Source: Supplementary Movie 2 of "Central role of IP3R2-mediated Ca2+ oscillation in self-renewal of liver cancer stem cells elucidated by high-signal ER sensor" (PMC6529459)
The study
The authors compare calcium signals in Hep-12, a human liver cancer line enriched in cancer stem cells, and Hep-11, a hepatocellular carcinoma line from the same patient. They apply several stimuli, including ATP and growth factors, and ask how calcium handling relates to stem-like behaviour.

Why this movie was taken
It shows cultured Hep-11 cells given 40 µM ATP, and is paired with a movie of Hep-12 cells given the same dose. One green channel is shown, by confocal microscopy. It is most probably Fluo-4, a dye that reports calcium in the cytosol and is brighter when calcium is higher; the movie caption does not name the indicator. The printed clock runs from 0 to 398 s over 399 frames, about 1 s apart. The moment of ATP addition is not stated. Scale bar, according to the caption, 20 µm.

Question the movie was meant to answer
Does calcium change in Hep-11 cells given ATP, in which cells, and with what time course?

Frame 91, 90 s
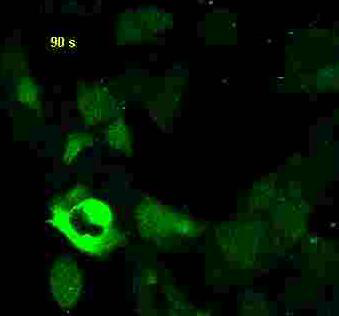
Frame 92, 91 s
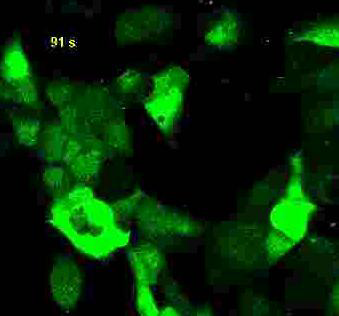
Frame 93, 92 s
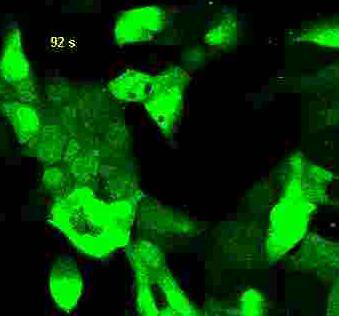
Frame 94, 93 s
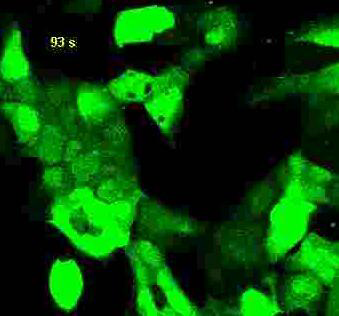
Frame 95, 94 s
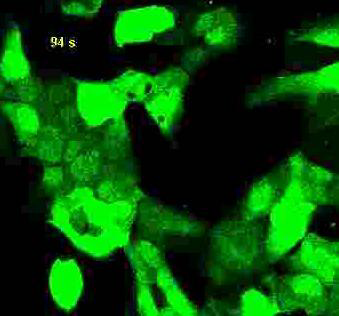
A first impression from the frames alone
Many cells visible at rest fire late and recover slowly, whereas many near-dark cells fire early and recover fast. Frames: at 91 s the strong responders are mostly cells barely visible at rest (triangular, forked, pale, left-edge and one cluster cell). The oval and upper compact cells fire at 92-93 s and the compact pair, large cell and elongated neighbour at 93-99 s. All of these were among the more visible at rest, and several stay clipped for one to two minutes or more. Earlier notes compared firing order with recovery, but not resting brightness with both. Established: calcium dyes buffer calcium, slowing rises and falls where loading is heavy. Inference: either dye load distorts the kinetics, or there are two cell states, compact and slow versus flat and fast, which would matter in a line compared with a stem-like partner. The ring, bright at rest but early, is an exception.

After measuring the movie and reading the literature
Brighter cells look slower, but clipping blurs why
In this one field, 8 of 9 liver cancer cells that were bright before ATP stayed lit longer than most dim cells, but all 9 ran off the top of the display, so we cannot tell how much of the difference is real, and bright cells were not clearly later to respond.

After ATP, Hep-11 cells light up one after another over about seven seconds, then dim over one to several minutes. The first reader saw that cells visible beforehand fire late and recover slowly, and proposed dye load or two cell states. The tests that could decide the cause (unclipped data, known black level, varied dye load, marker staining) cannot be run on this movie.

The late-firing half is weak. The named cells do follow the triangular, forked, edge and cluster cells. Across 31 cells, 6 of 9 bright ones and 8 of 22 dim ones fire after 91.5 s; rho is 0.28, p 0.13. Leaving out the ring, which is bright and first, gives p 0.04, and a threshold that dim cells cross more easily gives p 0.004. A small delay is possible but not shown. Onset and recovery do not go together (rho 0.17): only 7 of 31 cells are both late and slow.

The slow-recovery half is visible: 8 of 9 bright cells against 2 of 22 dimmer cells take over 100 s to fall by half (rho 0.65). Its true size is hidden, because all 9 bright cells are clipped for 40-160 s. The 17 never-clipped cells show no link, but none is bright, so they are not a test of bright cells.

I asked whether clipping is enough. Imposing each bright cell's clipping on the unclipped cells raises their half-decay from 57 s to 96 s if true peaks are 6 times rest, and to 163 s if 10 times, close to the observed 166 s. At 3.7 to 6 times, the range of the paper's amplitudes, 8 to 5 of the 9 cells remain unusually slow. Cutting all cells at the same multiple of rest gives no link with zero black offset (rho -0.08) but 0.34 at 20 units and 0.54 at 40. The offset is unknown, so clipping is clearly a large part, and a real or dye-related remainder is neither shown nor excluded.

Dye buffering is not favoured by the later fall, which is no slower in bright cells (64 against 92 s), though that window depends on the clipped peak. Two shape-based states are not supported: area and solidity do not predict recovery, but outlines are rough and no marker was stained.

The Hep-12 movie shows no significant onset or recovery link, a weak test. All figures of the paper were viewed; none plots this. Mixed responses in one line, variable lag and dye distortion are known. What is left is a description of one field, with the cause open.

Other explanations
1. Clipping alone (about 25%). For: simulation at 10x, no link with zero offset. Against: the 3.7-6x simulations; exponential back-extrapolation would need peaks of 70-100x rest in oval, topComp and b250 (fits unstable, and fast unclipped cells also give high values, e.g. triangle 82x against a measured 10x, so this is weak evidence).
2. Dye buffering or dye saturation in heavily loaded cells (about 15% as main cause). For: weak onset trend, flat tops, link at plausible offsets. Against: after the plateau bright cells do not fall more slowly (85-20% fall 64 against 92 s, group p 0.09, rho -0.38, p 0.03; the window is set by the clipped peak); ring bright but first; b250 and br318 dim but slow. Rise speed is not measurable.
3. Intrinsic cell states, compact-slow and flat-fast (about 10%). No marker exists here. Against: area-half rho 0.29, p 0.11; solidity-half 0.13, p 0.48; area-onset -0.14, p 0.45. Outlines are rough, so shape is not well tested. Large and elongated cells are among the slow ones.
4. ATP front or neighbour spread sets onset (about 5%). Against: distance from ring rho 0.11, p 0.56; pair distance against onset difference -0.07, p 0.16. x position gave rho 0.33, p 0.04 over all 38 seeds, so a weak left-to-right delay is not excluded.

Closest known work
Nearest opened: PMC4580325: one clonal line (HeLa, HEK293) gives transient, sustained or oscillatory rises to histamine or ATP, depending on density and calcium store. Same: mixed time courses within one line. Differs: ratiometric dye, no relation to resting brightness.
PMC6529459 (source, opened): same cells and stimulus; Hep-11 subpopulations differ in oscillation, not in brightness against kinetics.
PMC11011116 (opened): variable lag to half rise after agonist in HEK-293, set by dose and IP3-receptor isoform; not resting brightness.
PMC2835761 (opened): fluo-4 alters calcium dynamics in neurons by load, and it cites 5-20 fold delays with BAPTA-type dyes. Same: dye-load distortion; differs: neurons, induced spikes.
Abstract only: PMC5138832, high-affinity indicators distort timing.
Left as new: only the description that resting brightness and apparent recovery go together in this one Hep-11 field; cause unknown.

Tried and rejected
My first version blamed clipping for most of the recovery link. The per-cell simulation shows this holds only for true peaks near 8-10x rest, so that claim is withdrawn. Identical frames: none. Wave from the ring: no correlation. Within the 9 bright cells: rest-half rho 0.60, p 0.09; rest-onset 0.40, p 0.29; within the 12 cells clipped over 20 s, rest-half 0.42, p 0.17; no firm link. Exponential tail constants: rest-tau rho -0.36, p 0.05, medians 39 and 72 s, unstable fits. A plateau estimate that started before late cells fired was corrected in a check. Slow wobble in largeUp after 280 s was not pursued.

